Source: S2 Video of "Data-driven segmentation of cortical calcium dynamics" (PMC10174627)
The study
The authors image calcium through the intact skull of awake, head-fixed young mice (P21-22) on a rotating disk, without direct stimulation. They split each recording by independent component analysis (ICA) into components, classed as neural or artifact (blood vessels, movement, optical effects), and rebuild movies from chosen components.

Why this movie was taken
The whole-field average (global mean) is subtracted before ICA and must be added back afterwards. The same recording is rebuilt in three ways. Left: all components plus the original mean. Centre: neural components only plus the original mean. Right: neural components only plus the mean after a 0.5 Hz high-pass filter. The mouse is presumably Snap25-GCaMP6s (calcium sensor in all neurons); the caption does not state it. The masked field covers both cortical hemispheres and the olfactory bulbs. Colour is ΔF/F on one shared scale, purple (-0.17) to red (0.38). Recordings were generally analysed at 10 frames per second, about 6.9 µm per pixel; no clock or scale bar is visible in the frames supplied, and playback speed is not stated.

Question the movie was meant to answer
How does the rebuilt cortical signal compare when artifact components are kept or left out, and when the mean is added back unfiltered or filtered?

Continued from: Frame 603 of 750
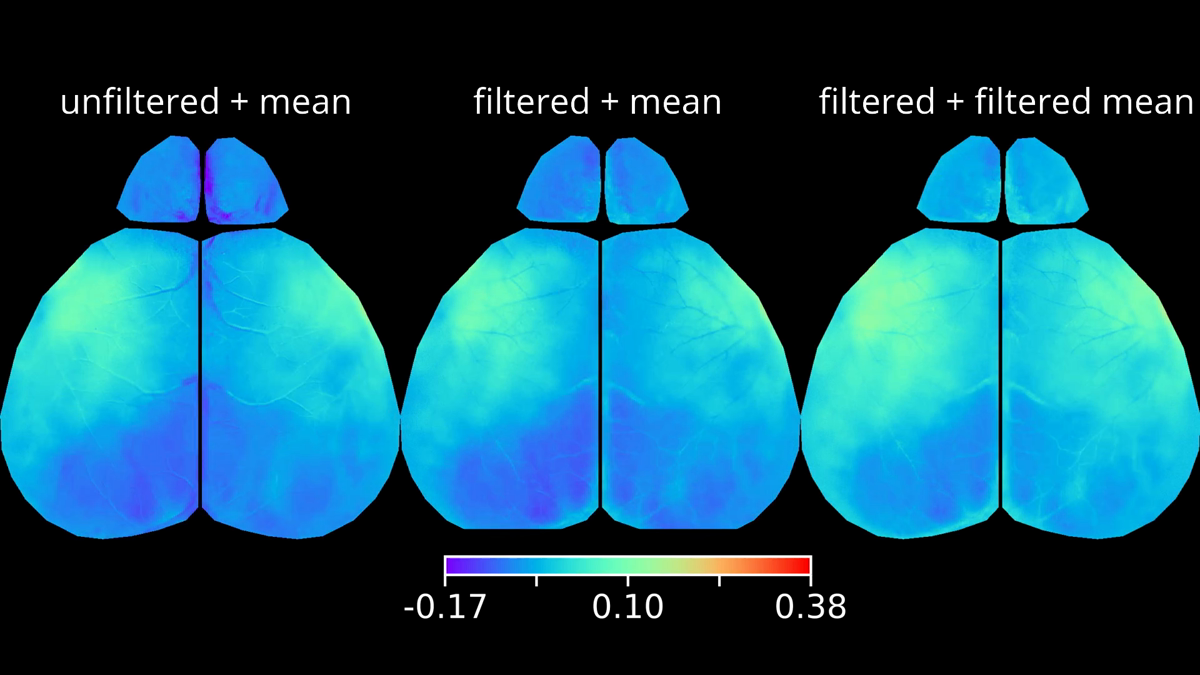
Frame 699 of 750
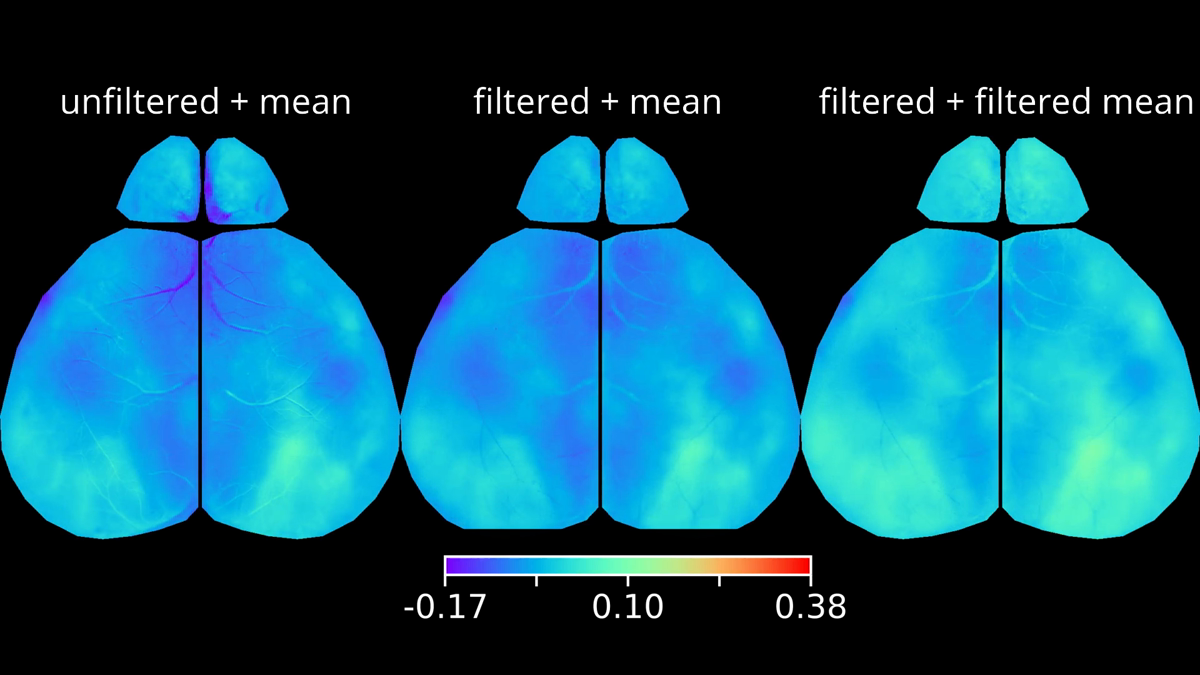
Activity passes from lateral somatosensory to visual cortex over nearly four seconds, and olfactory-bulb neurons activate briefly. As the frontal surge fades, paired lateral somatosensory patches, probably barrel, and small medial frontal foci appear together, suggesting shared thalamic or callosal drive. Retrosplenial neurons meanwhile rise and fall together on both sides, with four peaks about 0.7 seconds apart, a rhythm that suggests alternating excitation and withdrawal. The far-lateral area activates again in one hemisphere for under a second, beside low visual cores. Visual neurons recover later, just as retrosplenial and midline cortex quietens, another reversal between these networks. Visual activity ends stronger in one hemisphere, and the somatosensory areas that led are now paired lows.

Both bulbs climb from a low to clear activity within about 0.6 seconds, hold for about half a second, then fade. This survives artifact removal, favouring a neural origin; sniffing or arousal could drive it, but breathing is not shown. The interbulbar vessel stays low only in the full rebuild.

The slow mean is negative, nears zero as the bulbs peak, then falls again. High-passing therefore understates the bulbs' rise and fall.

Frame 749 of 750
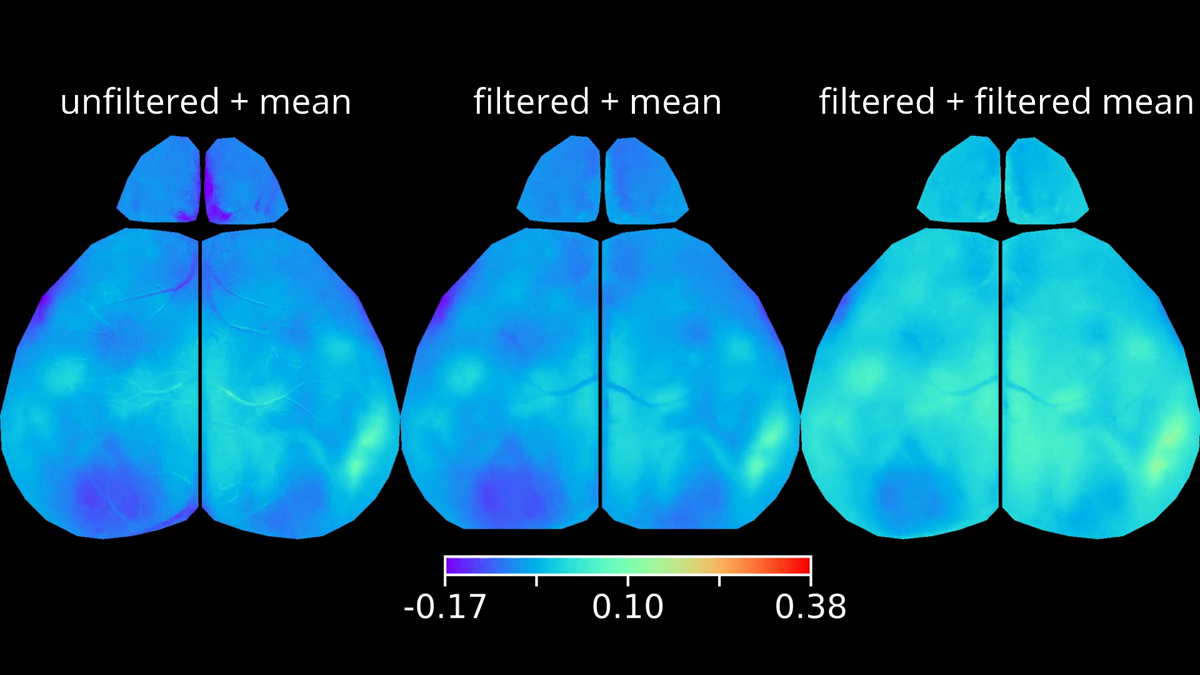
Visual cortex goes quiet again and activity crosses somatosensory, frontal and medial territory over two seconds. Retrosplenial neurons dip as the visual response fades, then rebound within about half a second as paired lateral somatosensory patches, probably barrel, activate. One hemisphere's patches merge and extend medially while its partner keeps only a compact focus. Frontal cortex then joins on both sides, suggesting callosal or shared thalamic recruitment. Activity later contracts to the midline and medial parietal cortex beside deep visual lows. The far-lateral area seen before, probably auditory or temporal association cortex, activates once more and stays active for the last 0.6 seconds or so, so local firing probably continues.

Small bulb foci, probably glomeruli, outlast the fade reported earlier before the bulbs quieten.

All three rebuilds keep this regional sequence, but the slow mean stays negative, so high-passing hides the global depression. A transverse vein remains pale with artifacts kept but dark over active parietal cortex without them: removal reduces vascular signal without fully isolating neurons.

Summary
Cortical neurons report spiking and synaptic input through a calcium sensor (presumably GCaMP6s). Activity moves among regional networks, often on both sides together, probably through callosal or shared thalamic drive. The movie runs in real time: it holds 300 samples at 10 per second, lasts 30 seconds, and each frame is 0.04 s.

It opens with paired medial sensorimotor and posterior visual-retrosplenial activity on a high slow mean. Visual cortex quietens by about 4 s, whereas sensorimotor activity dims, rebounds and persists, unequally, until about 6 s; the olfactory bulbs flare near 5 s. Visual cortex then stays low for about two seconds, and by 8 s the sensorimotor areas are low too. From about 8 to 20 s, frontal, lateral somatosensory, visual and retrosplenial areas alternate, some switching within 0.2 s, while the sensorimotor areas are often low islands.

Just before 21 s medial cortex rises broadly; sensorimotor activity returns, peaks near 22 s and fades by about 24 s as the slow mean turns negative. The bulbs rise with this episode and again, alone, near 27 s. The movie ends with deep visual lows and one active far-lateral area.

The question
The movie clearly shows how the rebuilds differ, but only partly shows which is closest to neuronal activity. Keeping artifact components adds strong sinus and vessel signals (frames 1 and 523) and the olfactory vessel's low (frames 399 and 749). Leaving them out preserves the regional patches, but vessels remain as pale or dark lines, so separation is incomplete. High-pass filtering keeps regional patterns and global changes faster than about two seconds but removes slow shifts: it lowers the cortex at frames 1 and 523, raises it at frame 749, and barely matters at frames 211 and 399. The slow mean could carry arousal, movement or blood. The sinus signal removed as artifact rises and falls with it (correlation about 0.87), and in other awake mice even an inert fluorescent protein appears about 1% brighter at running onset under two-photon imaging, with strong widefield responses too (PMC12119086). Here the slow mean reaches about 17%, so blood alone is an unlikely explanation, but without a haemodynamic or behavioural record the movie cannot separate them.

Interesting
1. The sensorimotor areas are strongly active in two episodes with a positive slow mean (frames 1-149 and 523-599) but are often low islands between them (frames 211 and 399). They may switch with locomotion or arousal. The pattern is clear; the cause is a guess, and between the episodes the two signals are uncorrelated. Wheel speed, pupil size and haemoglobin-corrected imaging would test it.

2. Retrosplenial cortex dips repeatedly and on both sides at once. Two dips accompany fading sensorimotor activity (near 4 s and 23 s), but an equally deep one comes near 17 s, when those areas were already low, and later four peaks follow one another about 0.7 s apart. The dips therefore do not belong to sensorimotor offset alone; a fast alternating rhythm is a likelier, still tentative, reading. Longer recordings with electrodes, or event-triggered averages across mice, would test it.

3. An elongated far-lateral area activates four times in the same hemisphere (near frames 409, 465, 639 and 745), with a clear but weaker counterpart only once. It may be auditory or temporal association cortex receiving one-sided input. The recurrence is fairly certain; its identity and one-sidedness are not, because the counterpart may lie outside the mask. Tone mapping, sound recording and a wider lateral view would help.

